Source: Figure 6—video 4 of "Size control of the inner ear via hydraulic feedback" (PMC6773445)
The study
The authors use live confocal imaging, pressure measurement, perturbations and a physical model to study how the otic vesicle, a closed epithelium around a fluid-filled lumen that becomes the inner ear, reaches its size and shape.

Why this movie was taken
It is one of the actin perturbation experiments, done on embryos of different stages; this one was about 20 hours post-fertilization (hpf). The embryo is Tg(actb2:myl12.1-eGFP), in which green shows the distribution of myosin II. It was treated with cytochalasin D, which inhibits actin dynamics (caption: 100 µM; the methods describe injection into the cardiac chamber). When the drug was given relative to the first frame is not stated. Three linked panels appear to be orthogonal slices through one confocal stack, with coloured lines marking the slice positions; the large lower-left panel is probably XY. The dark central cavity is the lumen; the apical cell surfaces face it. The printed clock runs from 20:00 to 20:57, apparently hours:minutes post-fertilization. Scale bar 20 µm.

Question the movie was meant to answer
With cytochalasin D at this stage, what happens over time, if anything, to the myosin II signal and to the size and shape of the vesicle and its lumen?

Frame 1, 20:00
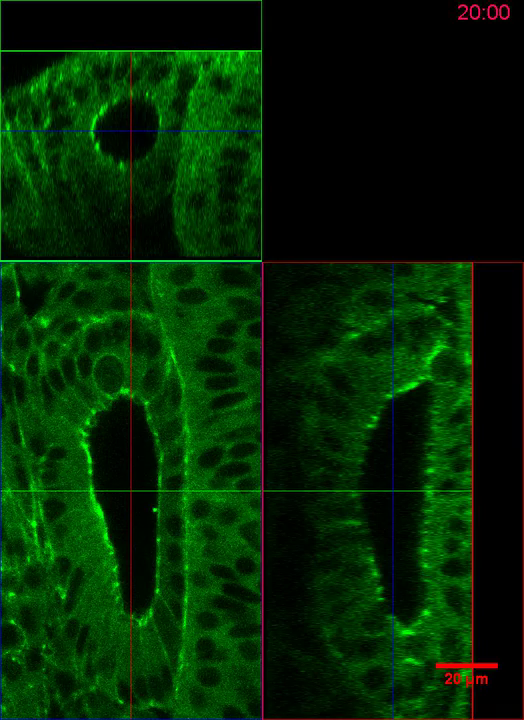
The otic vesicle is a closed epithelium whose cells turn their apical faces toward a fluid-filled lumen and their basal faces toward neighbouring tissue, here the hindbrain on one side, with its packed elongated nuclei. Ion and water transport into the lumen is thought to build pressure that stretches the wall. Myosin II pulling on cortical actin gives cells tension to resist that stretch, and also drives apical constriction and rounding at division. Cytochalasin D caps actin filament ends and blocks their growth, so it tests whether this network holds the wall's shape and limits lumen expansion.

At 20:00 the epithelium is intact and polarised. Myosin II lines the apical surface as a beaded band, strongest along parts of one pole, and also marks the basal boundary with the hindbrain; nuclei exclude it. The beads are probably junctional actomyosin cut in cross-section, because untreated vesicles of this stage show them too. A rounded cell with a cortical myosin ring sits near one end of the lumen and is probably in mitosis. The lumen is a narrow, tapered cavity, roughly 70 by 20–21 µm, nearly circular in cross-section. The wall is thick at both poles and thinner facing the hindbrain. Because dosing time is unknown, this may not be an untreated baseline.

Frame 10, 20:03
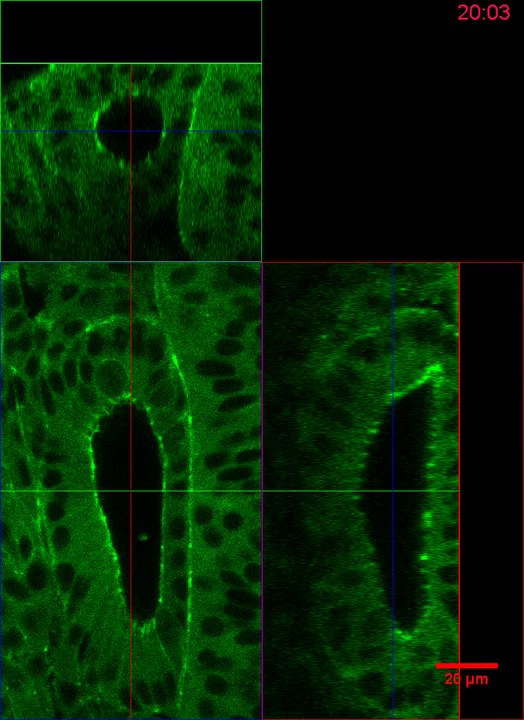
The vesicle wall is still holding its shape. The lumen remains about 70 µm long and 20–21 µm wide, tapered lengthwise and nearly round in cross-section, so pressure and wall tension have not visibly fallen out of balance in these three minutes. Myosin II still lines the apical surfaces as a beaded band and forms a continuous strip at one pole, so the drug has not visibly dispersed it.

The tissue has shifted slightly relative to the slices, so local differences may reflect different cells being cut. These include the sharper basal line at the hindbrain and the loss of a rounded profile beside the apical strip. The probable mitotic cell near the lumen's end remains round, with a fainter cortical ring and no visible furrow. A small myosin-positive speck, earlier near the hindbrain-facing wall, now appears within the lumen; it could be a drifting shed fragment or a different particle.

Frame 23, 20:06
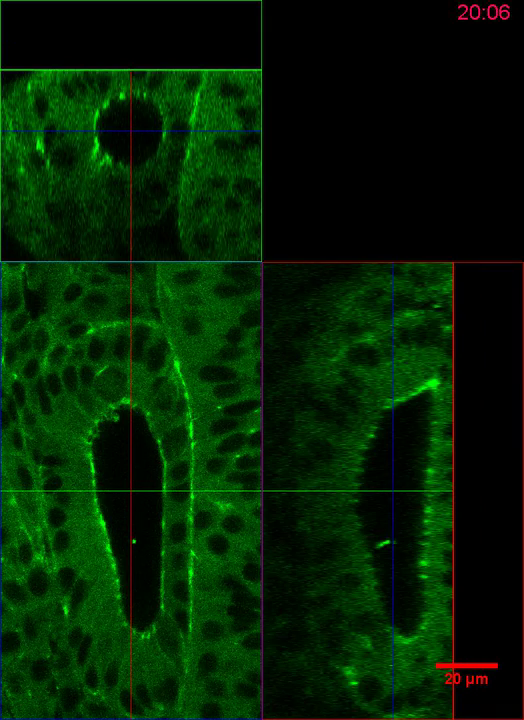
The rounded cell near the lumen's end may be starting to divide: a short myosin II streak about the length of a cell edge has appeared on its basal side, where a cleavage furrow could begin, although nothing yet crosses the cell.

A few small bright foci also now lie between hindbrain nuclei, with a diffuse patch beside them. In other cells, cytochalasin D breaks the actin network into pieces that myosin contracts into aggregates, but these foci are few, and the embryo has shifted by a few micrometres through the slices, so they may simply be newly cut. On the vesicle's other side, myosin-rich streaks have been present since 20:00 and have not multiplied. There is therefore no tissue-wide clumping.

The apical surface at one shoulder of the lumen has become scalloped, with one small profile protruding into the cavity, perhaps from local cortical weakening or uneven contraction. The vesicle still holds: the apical band persists, the basal line is at its sharpest so far, and the lumen remains about 21 µm wide and 70–73 µm long. The luminal speck has moved; its streak in side view suggests a free particle drifting during the scan.

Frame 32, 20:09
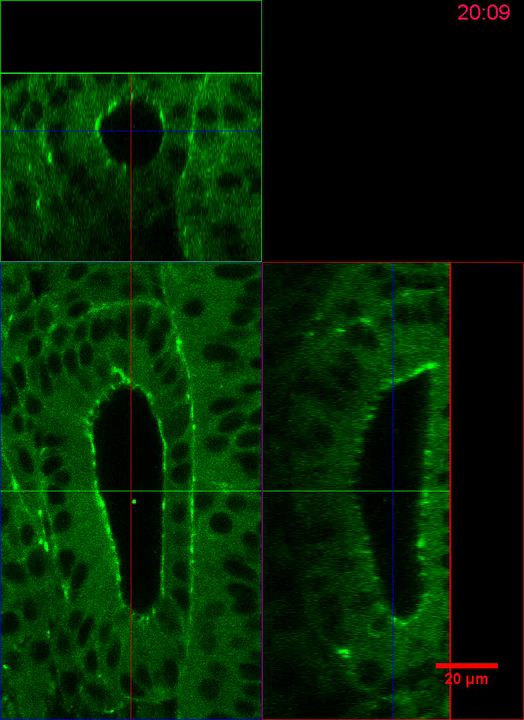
The rounded cell at the lumen's end has probably divided in the last three minutes. In its place, a short, hooked myosin-rich line about 6–7 µm long runs from the apical surface into the epithelium, with a pale body on each side of its inner end. That is what a late cleavage furrow between two daughters, drawn toward the apical surface, would look like. An oblique cut through the neighbouring apical strip is less likely but possible, since the tissue drifted roughly 6 µm lengthwise. If this is cytokinesis, these cells still have enough actin and myosin to build and close a furrow.

The vesicle keeps its balance of lumen pressure and wall tension: its lumen remains about 21 µm wide and 73–74 µm long, and myosin II stays along the apical surface and the basal boundary with the hindbrain.

The nearby shoulder is less scalloped, so that distortion was transient or slice-dependent. The small hindbrain foci have mostly faded, so they give no support for drug-induced clumping. The luminal speck moved about 7 µm relative to the wall, supporting a free particle.

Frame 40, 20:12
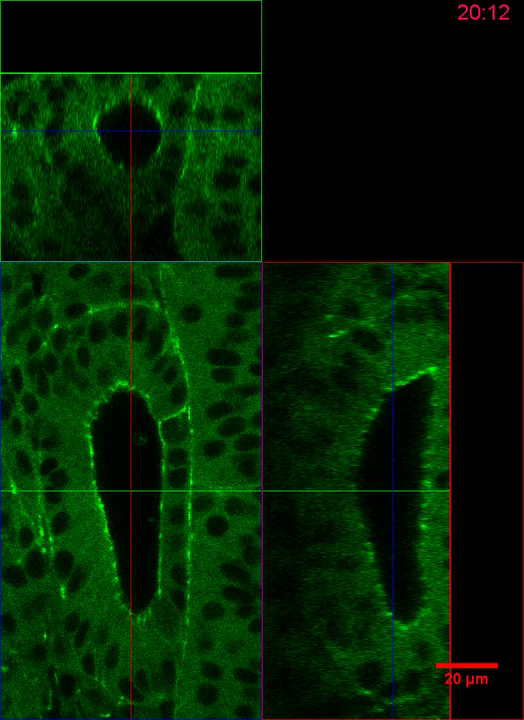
A cell in the hindbrain-facing wall has strengthened its lateral cortex: a continuous myosin II line now spans the epithelium from apical surface to basal boundary. It follows an edge of the broad, pale cell already present at 20:09, which lacked a crisp nucleus, so this is probably the cortex of a mitotic cell tightening against its neighbour. A new boundary between daughters is also possible, but no furrow was seen closing, and a slight slice shift could have exposed an existing face.

The hooked line at the lumen's end has gone, leaving a beaded apical cap with faint, separate dark bodies in the epithelium behind it. This fits a furrow that has finished closing, though no daughter boundary is resolved.

The vesicle otherwise holds: its lumen is still about 21 µm wide and 72 µm long, with apical and basal myosin retained. A faint ring-like body about 3 µm across now sits in the lumen, possibly a shed cell fragment.

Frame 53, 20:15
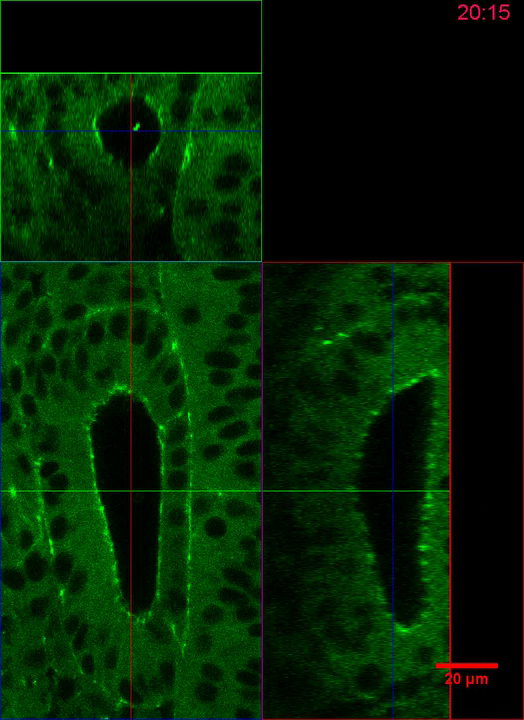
The cell in the hindbrain-facing wall has lost most of its strong lateral myosin II line, and a darker nucleus now shows inside it: only a faint stretch of line remains between a bright apical spot and the basal boundary. A brief rise and fall followed by a returning nucleus fits a cortex that tightens for mitosis and then relaxes, although no furrow or second daughter is visible here.

Near the vesicle's narrow end, a second pale cell, without a crisp nucleus since 20:00, has been replaced by a darker nucleus-like body, and a bright forked myosin line now runs between it and the nucleus on its other side. This may be another division finishing, or a newly cut cell edge. At the hindbrain boundary, cross-section shows a brighter basal streak, which does not establish drug-induced clumping.

The wall still contains the lumen pressure: the cavity remains about 20–21 µm wide and 71–72 µm long, with its beaded apical band intact. The ring-like body has left the plane, and a bright particle crosses the lumen in cross-section, its stepped outline suggesting drift in the fluid during the scan.

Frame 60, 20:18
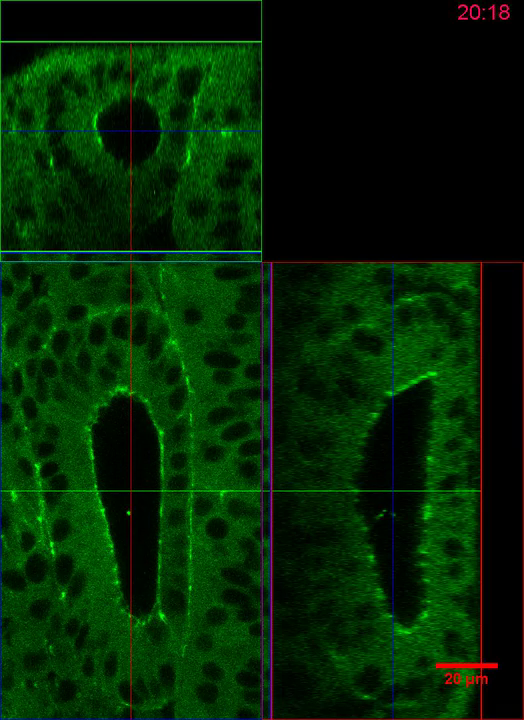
The epithelium has probably completed the division seen at the broad pole: where the rounded cell sat until 20:06, two small nuclei now lie about 6 µm apart. At the narrow end, the bright line of 20:15 has drawn up into a short myosin-rich spur at the apical surface, between a re-formed nucleus and its neighbour. A furrow remnant pulled to the apical side would look like this, though a contracting junction or an obliquely cut cell edge is possible. In the hindbrain-facing wall, the third cell has lost most of its lateral line, again fitting relaxation after mitosis.

Elsewhere, the basal myosin II line facing the hindbrain is thinner against its surroundings than at 20:06, and nuclei in and around the vesicle look rounder, so cells may be losing some cortical tension.

The vesicle still contains its lumen: the cavity is about 20 µm wide and 72–74 µm long, slightly deeper than wide in cross-section, with apical myosin retained. The imaged depth range has shifted, again exposing the outer wall and overlying tissue up to the embryo's surface; this is not tissue growth. The luminal particle lies about 7 µm farther along, consistent with free drift.

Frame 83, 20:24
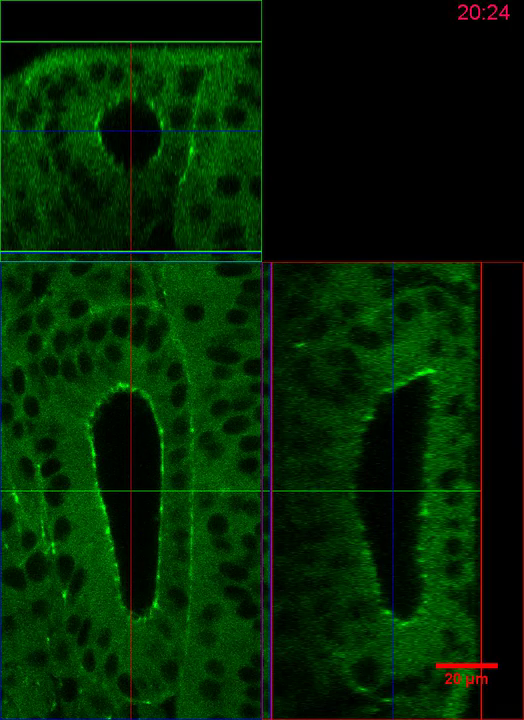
The vesicle's outer boundaries are losing myosin II faster than its apical surface. The basal line against the hindbrain, nearly twice as strong as its surroundings at 20:15, has continued to thin, and the bright focus where it meets the vesicle's far pole has faded. In cross-section the same boundary is still a long, continuous line, so the loss is partial. With actin growth blocked, a basal cortex that turns over could fail to rebuild, but the movie does not report actin itself.

In cross-section, apical myosin in the hindbrain-facing wall now looks like a row of separate beads; nuclei have shifted there, and along the main slice this wall's apical signal has not fallen, so more junctions may simply be cut. At the narrow end, the spur has shortened into a bright apical spot that was present at 20:21 and remains now, as a persistent junction or a division remnant might.

The lumen is about 20 µm across at its broadest and 73–75 µm long. The hindbrain-facing wall has thickened from about 10.5 to 11.5 µm since 20:06, so its cells may be becoming taller as the cavity narrows slightly. The luminal particle drifted about 6 µm toward the narrow end by 20:21, then left the plane.

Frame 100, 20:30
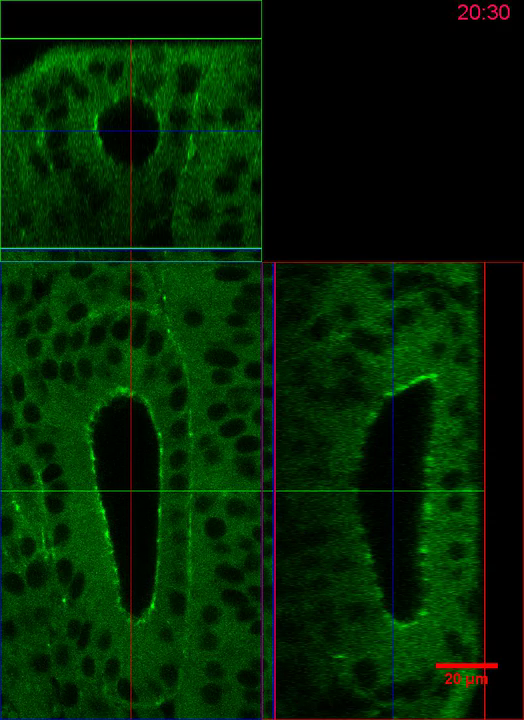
Half an hour into the recording, cells in and around the vesicle show changes that fit a weakening cortex, although the cavity is largely kept. Hindbrain and surrounding nuclei, many clearly elongated at 20:00, are now rounder, and myosin II at the hindbrain boundary has lost about half of its excess over nearby cytoplasm since 20:06. In an untreated vesicle at this stage, hindbrain nuclei stay elongated, so loss of the tension that keeps these cells slender is a plausible drug effect. The displayed slice lies at nearly the same depth relative to the lumen, so a different cut alone is a poor explanation.

The lumen is about 20 µm wide and 73 µm long, with the same taper; it has narrowed by about 1 µm since 20:12 and is now slightly deeper than wide. Apical myosin stays beaded along both long walls, so progressive apical fragmentation is only weakly supported. Away from the hindbrain, the shoulder near the broad pole has become finely stepped, probably where individual apical surfaces bulge between junctions; similar scalloping at 20:06 did not last. Two bright specks appeared inside the lumen near the broad pole at 20:27 and were gone by 20:30, fitting free particles.

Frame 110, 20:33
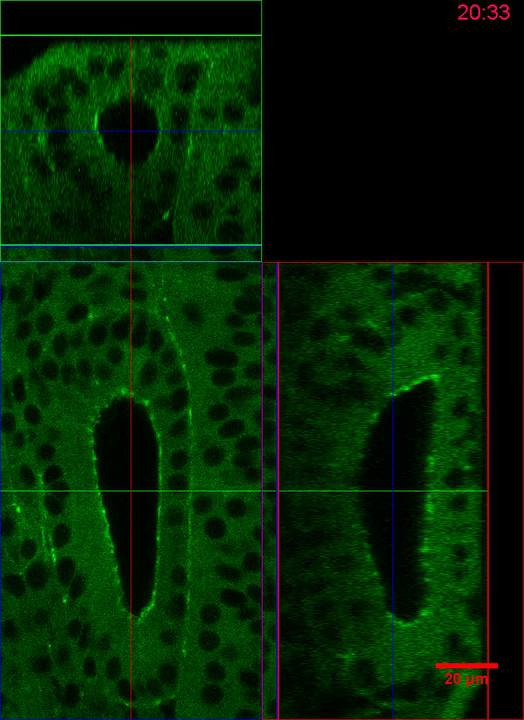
The vesicle is narrowing slightly between hindbrain and outer side while keeping its length: the cavity is about 72 µm long and 19.5 µm at its broadest, roughly half a micrometre less than at 20:30 at matched positions along its length. Apical myosin II is retained all round. A lumen losing width without growing is compatible with a wall that no longer balances forces equally in all directions, but each step is close to measurement error.

The shoulder away from the hindbrain now bulges less, and its fine steps have softened. That relief may reflect small changes in individual apical surfaces, but the embryo has also moved about 1 µm in depth, enough to explain it. Like the earlier scalloping, it does not show lasting cortical failure.

The outward-facing wall's apical beads now merge into a more even row in side view, while the strip at the broad pole looks slightly more granular. With these opposite changes, progressive drug-induced fragmentation remains unsupported. A bright myosin focus has appeared deep along the hindbrain boundary in cross-section; it could be local contractile actomyosin or a newly cut edge.

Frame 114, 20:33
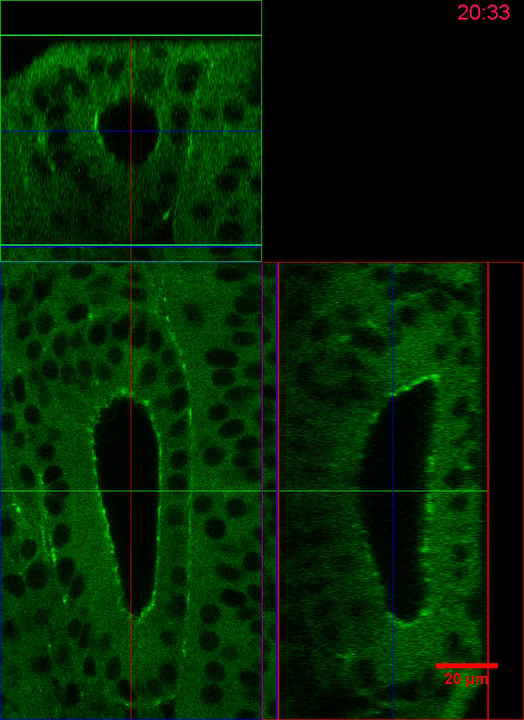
The vesicle gives no new information here: the clock still reads 20:33, and every nucleus, apical bead and basal myosin II streak is exactly where it was, so this is the same recorded stack shown again. Living tissue in this movie has shifted a little and changed its fine myosin pattern between stacks, so perfect sameness means no biological time has passed. It should not be counted as added evidence that the wall resists cytochalasin D.

The state at 20:33 therefore stands: the lumen is about 72 µm long and 20 µm wide, apical and basal myosin II are retained, and neither wall failure nor lasting myosin clumping is established. The focus deep along the hindbrain boundary and the streaks beyond the vesicle's other side still need a later stack to show whether they persist or were only newly cut edges.

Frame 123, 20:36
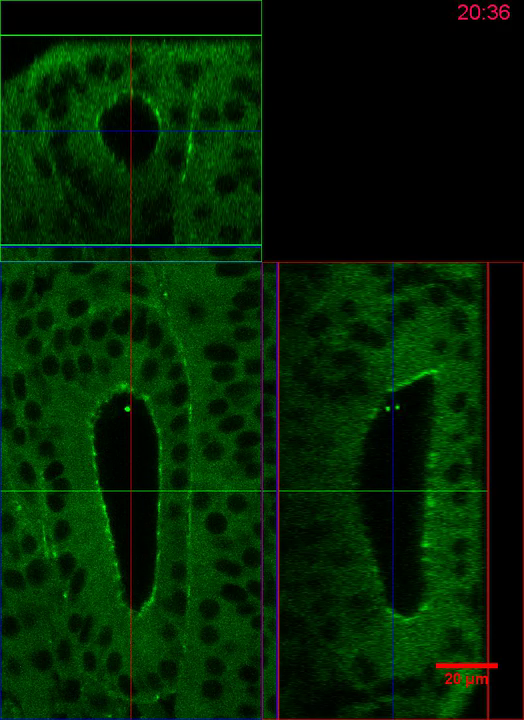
The vesicle's wall keeps the cavity about 72 µm long and 19.5 µm wide, but it is no longer quite the shape it was: in cross-section the lumen is now about 18 µm between hindbrain and outer side and 21–22 µm deep, where it was nearly round at 20:00. The myosin II strip at the broad pole, granular at 20:33, is again a nearly smooth line. The deep hindbrain focus has given way to a longer basal streak in cross-section, and the streaks beyond the vesicle's other side are dimmer, continuing a decline since the start. With the tissue shifted 1–2 µm lengthwise, individual changes fit newly cut edges better than lasting actomyosin clumps.

Two compact specks now sit in the lumen, about 3 µm apart in depth and roughly 5 µm from the broad pole's apical surface. A similar pair appeared there at 20:27, so my reading of simply free particles is less secure. In zebrafish at about this stage, cilia at the poles tether otolith precursor particles (PMC3555896); these specks may be such particles or debris loosely held there, though chance drift remains possible.

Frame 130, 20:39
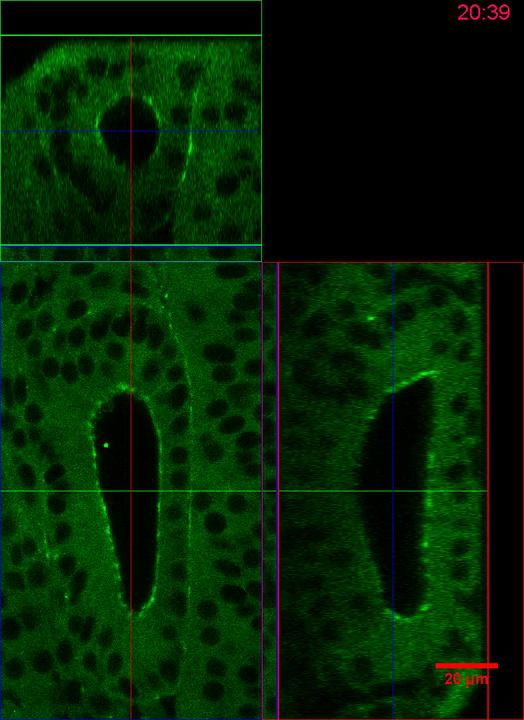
The otic wall still contains its lumen, about 73 µm long and 19–20 µm wide, with apical myosin II retained, though in cross-section the cavity is clearly deeper than wide, by about a fifth. Cytochalasin D has not caused visible collapse or swelling.

At the broad pole's shoulder away from the hindbrain, apical surfaces now bulge a few micrometres into the lumen, as dim, rounded profiles beyond the myosin beads. A cortex weakened between junctions could bleb this way, and this shoulder was also uneven at 20:06 and 20:30. That recurrence makes a local irregularity more credible, but a sloping pole cut obliquely would look similar.

The pair of luminal specks has left the pole, and one compact speck now lies about 14 µm away. If it is one of them, it drifted freely, which weakens my suggestion that they were held by tether-cell cilia. The basal myosin streak facing the hindbrain persists in cross-section, so it is probably a stable boundary rather than a transient focus, even though the line in the main slice is weaker than early in the recording.

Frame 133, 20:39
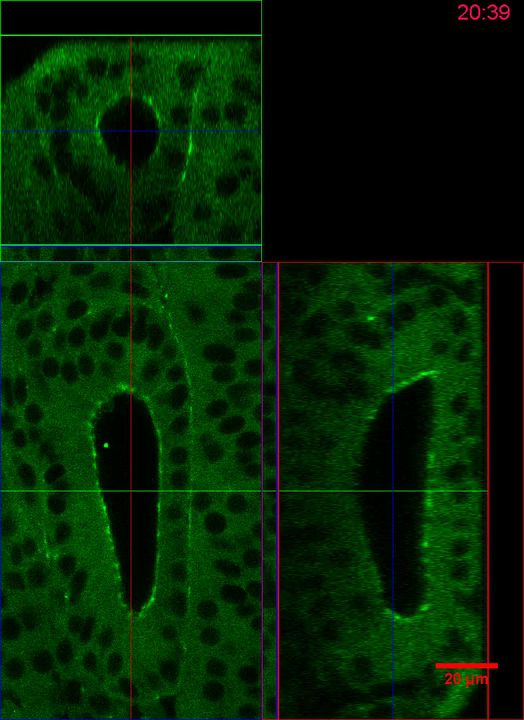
The vesicle shows no new biology here: the clock still reads 20:39, and every nucleus, apical myosin II bead and basal streak is unchanged. Even the luminal speck, which has moved several micrometres between stacks, sits in exactly the same place, so this is the same recorded stack repeated. It adds no evidence that the wall resists cytochalasin D, nor that the speck is held in place.

The state at 20:39 therefore stands: the lumen is about 73 µm long and 20 µm wide, with apical and basal myosin II retained. The rounded profiles protruding into the lumen at the broad pole's shoulder, away from the hindbrain, are still known from a single time point. If they are blebs from a weakened apical cortex, a later stack should show them growing, retracting or spreading to neighbouring cells; if they come from an oblique cut, they should change along with nearby nuclei as the tissue shifts.

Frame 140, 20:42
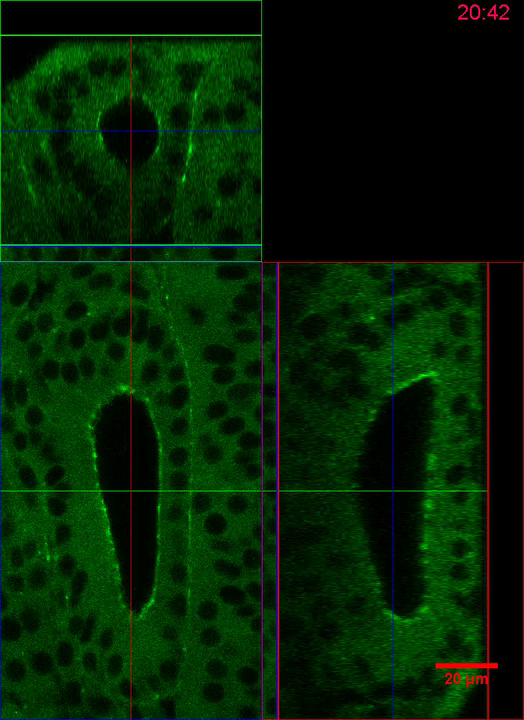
The apical surfaces at the broad pole's shoulder have smoothed within three minutes: the rounded profiles bulging into the lumen at 20:39 are gone, leaving an even, beaded myosin II edge. Nearby nuclei have barely moved, so the oblique-cut explanation is less convincing than I suggested. Apical blebs that retracted as cortex reassembled beneath them would fit, but so would loosely attached material that detached, since the luminal speck has also left the plane. Either way, the irregularity neither grew nor spread, so lasting cortical failure is not supported.

The wall still contains the lumen, about 72 µm long and 20 µm wide, with apical myosin II retained. The basal streak facing the hindbrain persists in place, strengthening its reading as a stable tissue boundary. On the vesicle's other side, a longer myosin-rich line appears in cross-section, farther out than the faint streak at 20:39; it is probably another tissue boundary newly cut or locally enriched, rather than a drug-induced clump.

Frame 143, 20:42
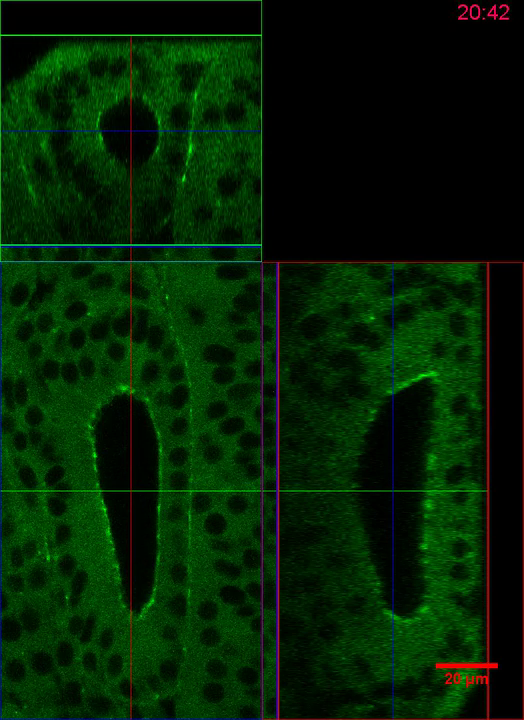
The vesicle adds no new biology here: the clock still reads 20:42, and every nucleus, apical myosin II bead and basal streak is unchanged, so this is the same recorded stack shown again. It is not further evidence that the wall resists cytochalasin D, or that the broad pole's shoulder has stayed smooth.

The state at 20:42 therefore stands: the lumen is about 72 µm long and 20 µm wide, with myosin II retained along the apical surfaces and the hindbrain boundary. The shoulder's recovery still rests on one time point. If its apical cortex is weakened and blebbing, bulges should return there in later stacks while nearby nuclei stay put; if loose material had simply detached, the edge should remain even. The myosin-rich line on the vesicle's other side also needs a later stack to show whether it is a lasting tissue boundary.

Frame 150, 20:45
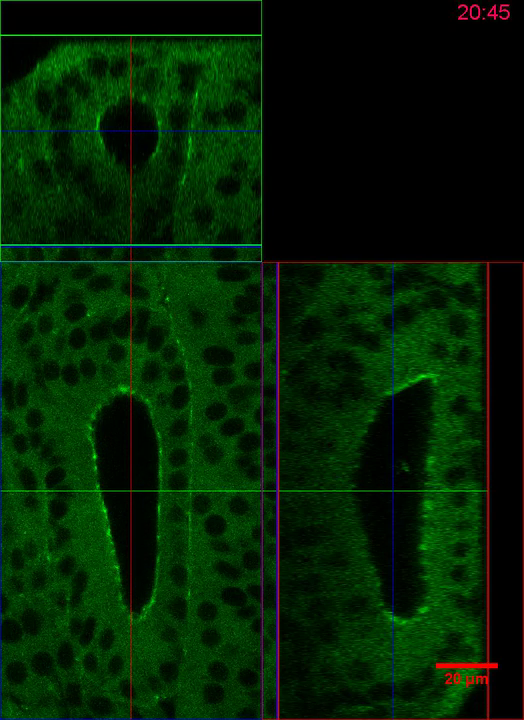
The vesicle's wall still holds its lumen: the cavity remains about 73 µm long and 19–20 µm wide, with beaded apical myosin II intact, and keeps its narrower, deeper cross-section of roughly 18 by 22 µm. The narrowing has levelled off, since these dimensions match those at 20:42. The broad pole's shoulder away from the hindbrain stays even for a second time point, so no new bulges support ongoing blebbing there.

A faint, grainy body 3–4 µm across has appeared inside the lumen, clear of the wall. It could be material shed from that shoulder or another drifting cell fragment; nothing here traces its origin.

On the vesicle's other side, the long myosin line seen in cross-section at 20:42 has been replaced by a short, shallower focus, while a faint line now runs lengthwise between nuclei in the main slice. This weakens my reading of a stable boundary at that exact place, but thin myosin-rich tissue edges cut differently still fit better than compact drug-induced clumps. The basal line facing the hindbrain persists, though somewhat dimmer in cross-section.

